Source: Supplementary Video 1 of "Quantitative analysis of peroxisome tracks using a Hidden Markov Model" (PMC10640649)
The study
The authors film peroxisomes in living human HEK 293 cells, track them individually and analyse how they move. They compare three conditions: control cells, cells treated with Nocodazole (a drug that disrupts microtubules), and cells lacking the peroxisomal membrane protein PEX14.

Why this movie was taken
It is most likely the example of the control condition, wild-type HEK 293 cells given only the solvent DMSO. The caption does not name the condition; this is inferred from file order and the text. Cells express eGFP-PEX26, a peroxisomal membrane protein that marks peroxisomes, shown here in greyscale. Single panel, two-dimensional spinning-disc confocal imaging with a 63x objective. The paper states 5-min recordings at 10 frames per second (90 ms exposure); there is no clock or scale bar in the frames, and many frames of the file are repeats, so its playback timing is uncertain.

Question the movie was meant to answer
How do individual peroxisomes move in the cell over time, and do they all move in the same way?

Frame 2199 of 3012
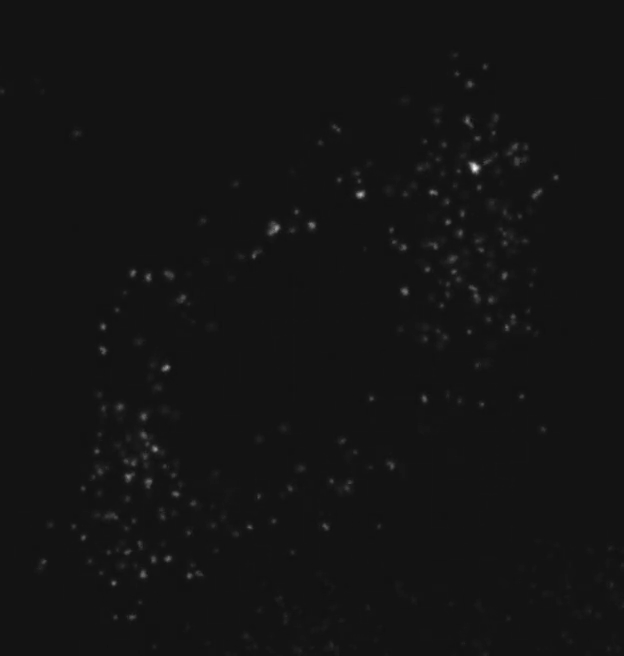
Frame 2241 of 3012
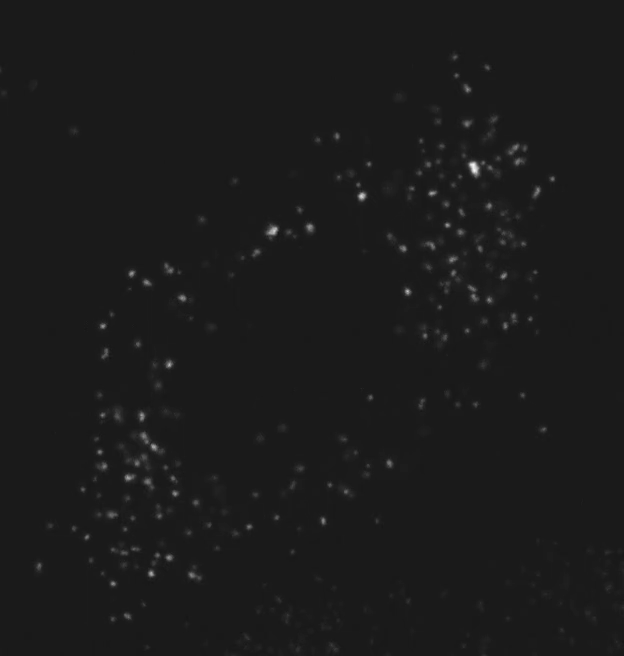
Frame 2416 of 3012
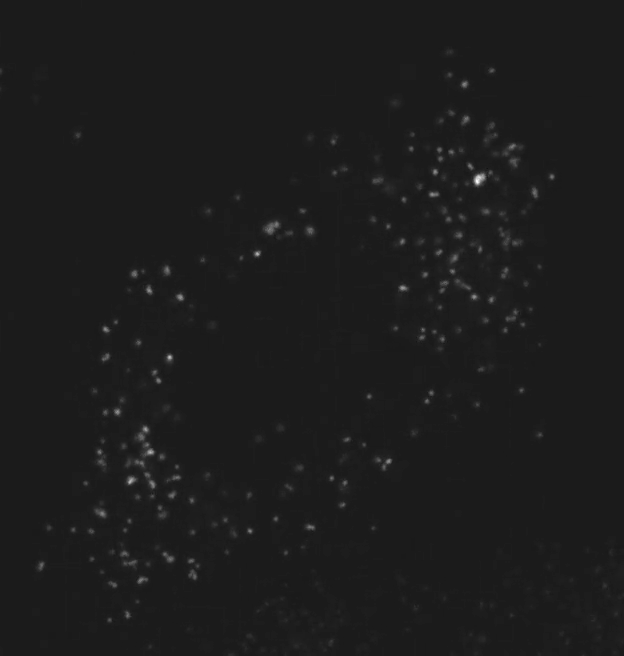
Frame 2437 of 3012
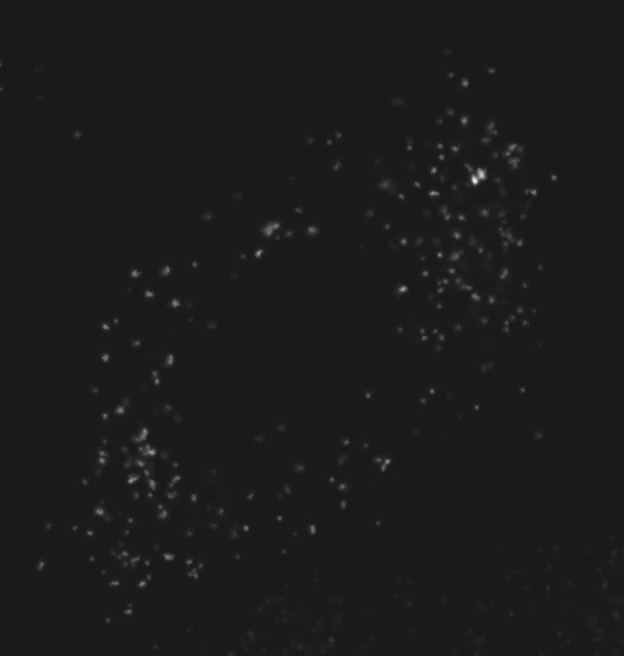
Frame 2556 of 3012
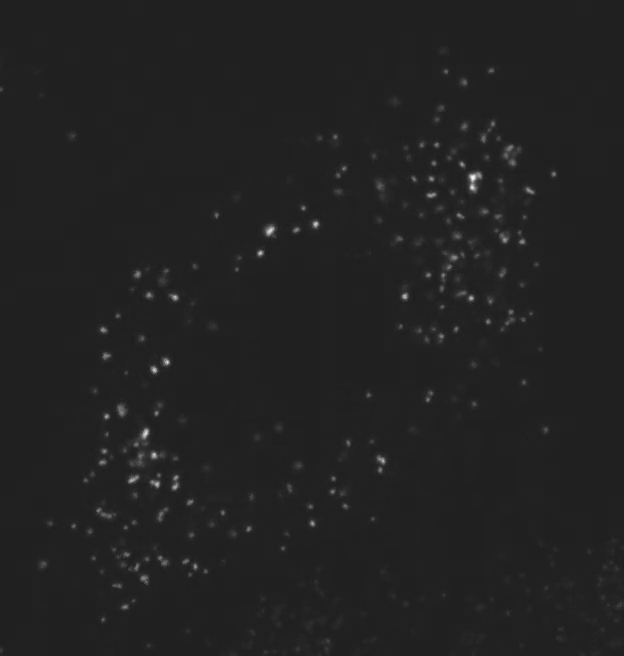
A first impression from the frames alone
A ring of dim peroxisomes around a dark centre persists while its neighbours rearrange. Seen: several dim puncta sit close together at this edge from about 1893. From 2437 to 2753 they look like a ring or cage around a small dark centre, clearest at 2495, 2556, 2581 and 2667. By 2839-3011 the ring has opened into separate puncta. The notes do not describe it. Over the same interval the adjacent brightest body changes shape repeatedly. Established: peroxisomes can contact lipid droplets, mitochondria, lysosomes and ER. Inference: the ring may be peroxisomes docked around one unlabelled organelle, which would be a form of confinement different from simple crowding. A chance arrangement seen at limited resolution is the main alternative.

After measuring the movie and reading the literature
A small peroxisome cluster keeps a ring shape
In one film of one human cell, four or five peroxisome spots formed a small ring with a dimmer middle for about half a minute, and three of them stayed together for longer, but no test in this film can show whether they surround another cell part or simply stay close to one another.

What the ring surrounds cannot be told from this movie: the deciding test needs a second label or z-stacks, and neither exists here. The ring itself is real: one ring in one cell.

At the upper edge of the dense peroxisome group, four to five dim puncta enclose a dimmer centre in 13 of 13 averaged windows, frames 2449-2760, about 31 s at the nominal rate. Before that the area mostly holds an open arc; the ring closes when lower puncta approach and briefly re-forms at 2833-2904. Four tracks are present in at least 12 of 13 windows, so the reader's first refuting condition is not met. "Dark centre" needs softening: it keeps 61-87% of the weakest rim brightness, is no more than about one blur width across, and with a stricter threshold lasts only 3 windows at a time. It could simply be the space between spots.

The association outlasts the ring. Two members stay about 9 px apart from 1345 to 3000, and a third stays beside them from 1945. Before the ring closed, their relative wobble was in the lowest 5-8% of pairs at similar distances. Against linkage: lasting close pairs are common here (13 of 60), close neighbours also drift left over longer intervals, the lower member is no more bound than average after the ring, and the core pair may be one constricted peroxisome.

Could chance do it? Displacing tracks independently never gave a hole longer than 6 windows in 44 trials. A conservative version matched 13 windows in 2 of 80 trials and never gave two long rings, whereas the cell has a second, frames 121-432, present in 11 of 13 windows. Chance is unlikely but not excluded: the ring was picked by eye, and random displacement can overlay spots and fill holes. Two members of the second ring separate afterwards, which suits a passing arrangement.

No comparable ring appears in the 2 other movies: Video 2 has only short holes, up to 4 windows, and Video 3 too few peroxisomes to test. One cell per condition supports no claim about treatment.

Best reading: a lasting peroxisome cluster that passes through a ring shape (about 50%), then chance (25%), then docking around a hidden organelle (18%). The mechanism is untested. The passages and figures of the paper examined discuss tethering but show no rings. Long-term peroxisome contacts are known, as are peroxisomes surrounding lipid droplets in adipocytes; only the tracked ring shape in this one cell is left as new.

Deciding test (inference): z-stacks with lipid-droplet, lysosome and mitochondrial dyes. Docking predicts a labelled body filling the centre throughout; clustering predicts none.

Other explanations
1. Peroxisomes docked around one unlabelled organelle (lipid droplet, lysosome, mitochondrion): about 18%. For: stable membership, leftward movement larger than the sampled neighbours during the ring, the hole re-forms at 2833-2904, a second ring exists. Against: the centre holds 61-87% of the rim level and is about one blur width across, as spacing alone could give; the core association far outlasts the hole; two ring B members separate; no such ring in the other 2 movies.
2. Chance arrangement in a slow, crowded region: about 25%. For: 2/80 conservative simulations matched 13 windows; only 3 windows at the stricter threshold; neighbours co-drift. Against: 0/44 independent simulations exceeded 6; 0/80 gave two long rings; core wobble is low outside the ring interval. Caveats: the ring was chosen because it looked striking, and random displacement can overlay spots and fill holes (hole rate 0.185 against 0.39 per window), so the null is too easy to beat.
3. One beaded or lobed peroxisome: about 5% as the whole explanation, but quite possible for the 47-441 pair, whose separation vector barely changes.
4. Compression, saturation or display artefact: under 2%. No repeated kept frames, almost no saturation, same structure in independent averages.

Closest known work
Nearest opened: PMC7041636 (review): live-cell studies show peroxisomes self-interacting in transient and long-term contacts, citing Bonekamp 2012 (not opened). Same: lasting association between peroxisomes. Differs: the passages read describe no ring.
PMC6989686 (opened): peroxisomes abundantly surround lipid droplet surfaces in stimulated adipocytes, by 3D-SIM, with live imaging of translocation. Same: peroxisomes arranged around one body. Differs: labelled droplets, adipocytes, stimulation.
PMC7344225 (review, opened): contacts with ER, droplets, lysosomes and mitochondria, including six-organelle labelling in COS-7; ER tethering restricts motility.
PMC12238565 (opened): in yeast with excess Pex3, peroxisome clusters surrounded by lipid droplets, the inverse geometry; clusters form without droplets too.
PMC5888202 (opened): moving peroxisomes inside peripheral accumulations show dynamic interactions.
PMC6683741 (Spastin tethering droplets to peroxisomes): not available to open.
Left as new: only the timed, tracked ring shape of one cluster in one HEK 293 cell.

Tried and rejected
A null made by rendering Gaussian spots was discarded: rendering the real positions failed to reproduce the real holes. An earlier full-frame version returned no output. Moving actual pixel patches passed that control but broke tracks into fragments, so a conservative version that keeps fragments together was added. Whole-frame drift correction was not used, because phase correlation gave erratic shifts over long gaps. Shared drift as proof of docking was rejected, because neighbours drift the same way over longer intervals. A repeatedly flagged site in the lower group (about 452,135) has only brief holes.

